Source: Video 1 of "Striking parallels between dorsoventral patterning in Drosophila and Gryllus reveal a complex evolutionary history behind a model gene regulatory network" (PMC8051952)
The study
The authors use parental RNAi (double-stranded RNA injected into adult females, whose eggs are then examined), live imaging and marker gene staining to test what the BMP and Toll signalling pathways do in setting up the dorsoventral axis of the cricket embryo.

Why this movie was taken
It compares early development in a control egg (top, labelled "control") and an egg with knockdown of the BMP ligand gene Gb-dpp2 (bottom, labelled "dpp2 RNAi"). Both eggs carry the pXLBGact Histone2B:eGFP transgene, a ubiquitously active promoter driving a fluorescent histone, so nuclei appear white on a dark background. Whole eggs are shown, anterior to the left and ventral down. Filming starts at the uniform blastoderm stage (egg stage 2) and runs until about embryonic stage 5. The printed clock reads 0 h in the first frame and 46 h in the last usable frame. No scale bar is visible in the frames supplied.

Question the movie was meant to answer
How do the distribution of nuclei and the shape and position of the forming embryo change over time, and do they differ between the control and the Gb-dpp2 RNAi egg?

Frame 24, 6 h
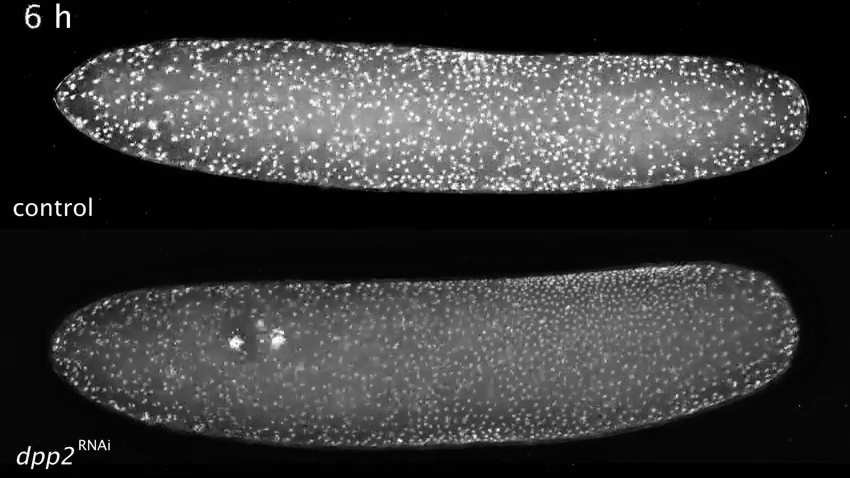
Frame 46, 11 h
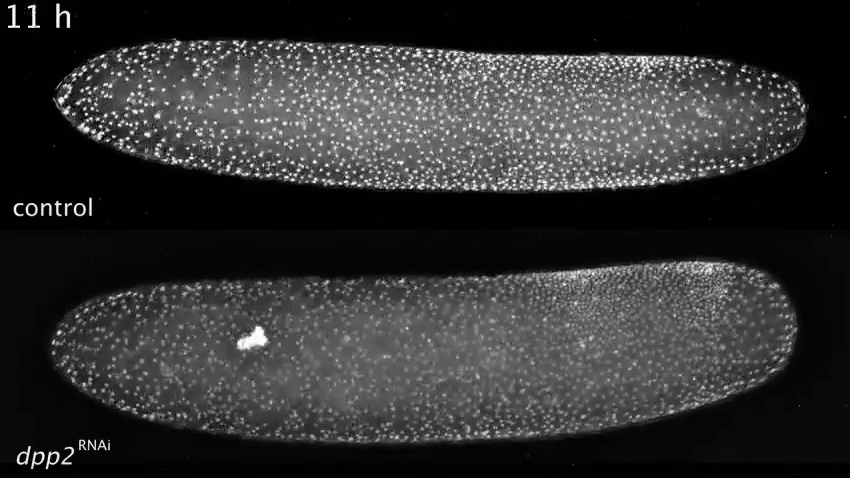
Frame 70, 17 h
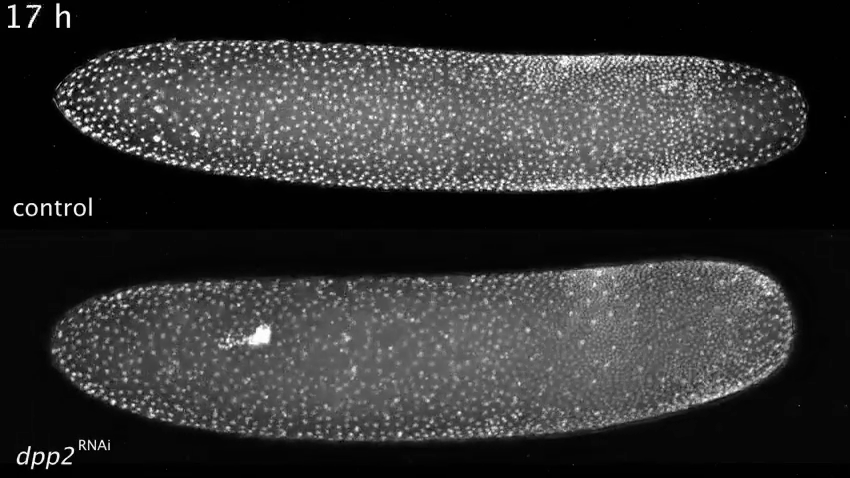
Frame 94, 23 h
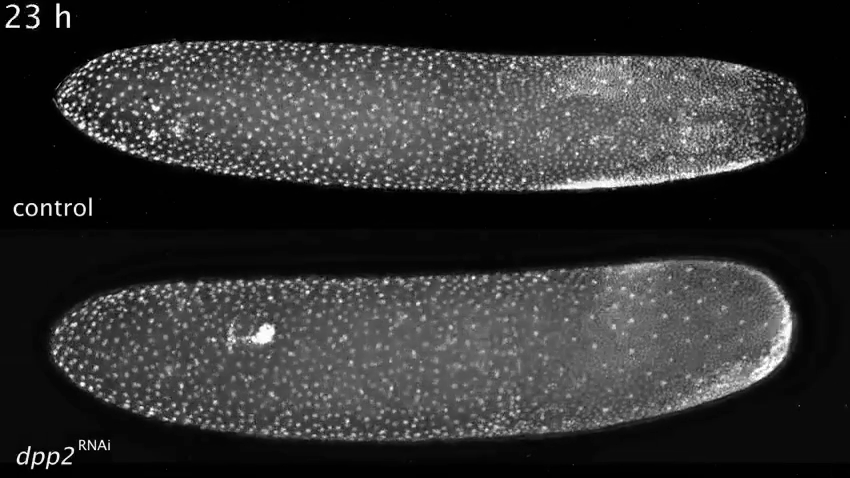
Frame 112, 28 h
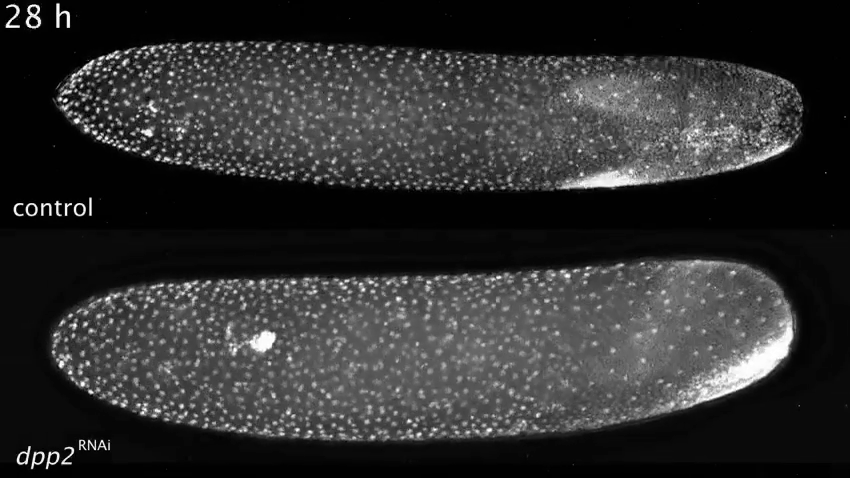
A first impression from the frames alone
Dense tissue appears to travel from the dorsal side around the pole to the ventral side. Seen: a dense focus sits at the posterior edge of the dorsal field at about 10 to 14 h, lies nearer the pole at 15 to 17 h, lines the pole at 18 to 22 h, and is a posterior ventral mass by 25 to 28 h while the dorsal part of the crescent fades. Inference: the sheet may flow around the pole, so the ventral mass could contain cells of dorsal origin and its ventral bias could come from movement. Alternatively, successive groups of cells condense locally, or ventral tissue rolls into view. The notes describe these steps separately but do not link them.

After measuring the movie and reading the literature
Dorsal cells move to, barely past, the pole
In one cricket egg with reduced dpp2, a dense sheet of dorsal cells slides to the rear tip of the egg and meets a second group that was already thickening on the ventral side, so the later ventral mass is mostly ventral tissue with, at most, a minority from the dorsal side.

First, the limits. The decisive test, following the same nuclei from 10 h to 28 h, cannot be done: images are about 30 min apart, from one side, without depth, and the mass saturates after about frame 92. The full sequence is one egg.

Within those limits the dense dorsal tissue does move. Streaks along the egg margin run unbroken from dorsal to the pole, and the density peak moves with them. Of 322 three-hour nuclear tracks from the dorsal edge (1,445 starts), all go posteriorly and 319 ventralward. Flow predictions meet detected nuclei in 64-76% of cases to frame 82, well above zero motion.

The ventral mass is not that patch relocated. The ventral margin brightens by frame 72, while the tip between is sparse. There, 160 of 218 tracks do not move ventralward: both fronts close on the tip. Backtracking gives 14-25% of the clearly ventral mass a dorsal origin and 66-76% a ventral one. Only 1 of 6 dorsal-edge seeds ends well inside the ventral side, and crossing of the pole is seen mainly once the image saturates. The margin flow also carries the edge less far than the streaks suggest. So a dorsal contribution is likely but its size is loose.

The egg does not roll rigidly, yet mid-egg nuclei drift dorsally later on, so an oblique view or tissue rotation could exaggerate the ventral bias.

Posterior movement of dorsal cells is ordinary: 7 of 7 other eggs show it, controls included. The ventral meeting point is what differs: +4.5 to +6.5% of egg length here, -3.5% in the other dpp2 egg, +1.5 to +3.0% in controls, +1.0% in the tkv egg, -0.5 to -2.5% in three Toll1 eggs. With 1 of 2 dpp2 eggs, I do not attribute it to the knockdown; late dpp2 phenotypes also vary widely.

The source paper gives the direction of condensation and calls this egg ventral-posterior and the other symmetric; its figures show stills and fixed stains without tracking. Dorsal-to-ventral flow during condensation is known in Tribolium (PMC6047830), and the source cites cricket condensation movements I could not read. What is left is a measurement in one egg. Photoconverting dorsal nuclei at 10 h in several dpp2 eggs would settle the share.

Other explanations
1. Full transport, the ventral mass mainly dorsal cells: about 8%. For: streaks pass the pole, 37% of the whole mass traces dorsally. Against: only 14-25% of its clearly ventral part does; 1 of 6 edge seeds ends there; early ventral thickening.
2. Local successive condensation with no transport: about 2%. Against: 322 of 322 tracks move posteriorly.
3. Rigid roll of the egg: about 2%. Oblique view of a symmetric flow, or rotation of the tissue inside a still egg: about 13%. For: mid-egg nuclei move down, then up; the ventral offset is in 1 of 2 dpp2 eggs. This could create the ventral bias without any real asymmetry and cannot be tested in one view.
4. Display artefact: does not explain the motion; it does explain part of the late brightness.

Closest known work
Nearest opened: PMC6047830 (Benton 2018, Tribolium). Photoconversion shows posterior-dorsal cells moving into the ventral epithelium, and it states that dorsal-to-ventral flow also occurs during condensation. Same kind of movement; differs in species, in being wild type, and mostly later in stage.
PMC8051952 (source, opened): direction of condensation, no tracking. Left as new: only the measured tracks and the rough dorsal share in one knockdown egg.
PMC9259616 (Gryllus nuclear tracking, opened): earlier stage; passages read do not cover condensation.
PMC4423117 (Oncopeltus, opened): marker-based ventralisation; no such flow in the passages read.
PMC7645651 (Tribolium serosa closure): abstract opening only.
Nakamura et al. 2010, the cricket cell-movement paper cited by the source, was not found and not read; it may already describe the normal movement.

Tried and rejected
Rigid roll. Brightness change without motion. Forward-backward error was dropped as validation because it reuses the same field. The first backtrack included stray specks and was repeated on the largest mass only. Attributing the ventral meeting point to dpp2 loss was dropped: 1 of 2 dpp2 eggs. The margin-flow meeting point in early windows is unstable in this egg and in both controls (two crossings or shifts of several % EL), so only full and late windows are used. Needed but not possible: end-to-end nuclear lineage, depth views, photoconversion, and a stage-matched second dpp2 egg.

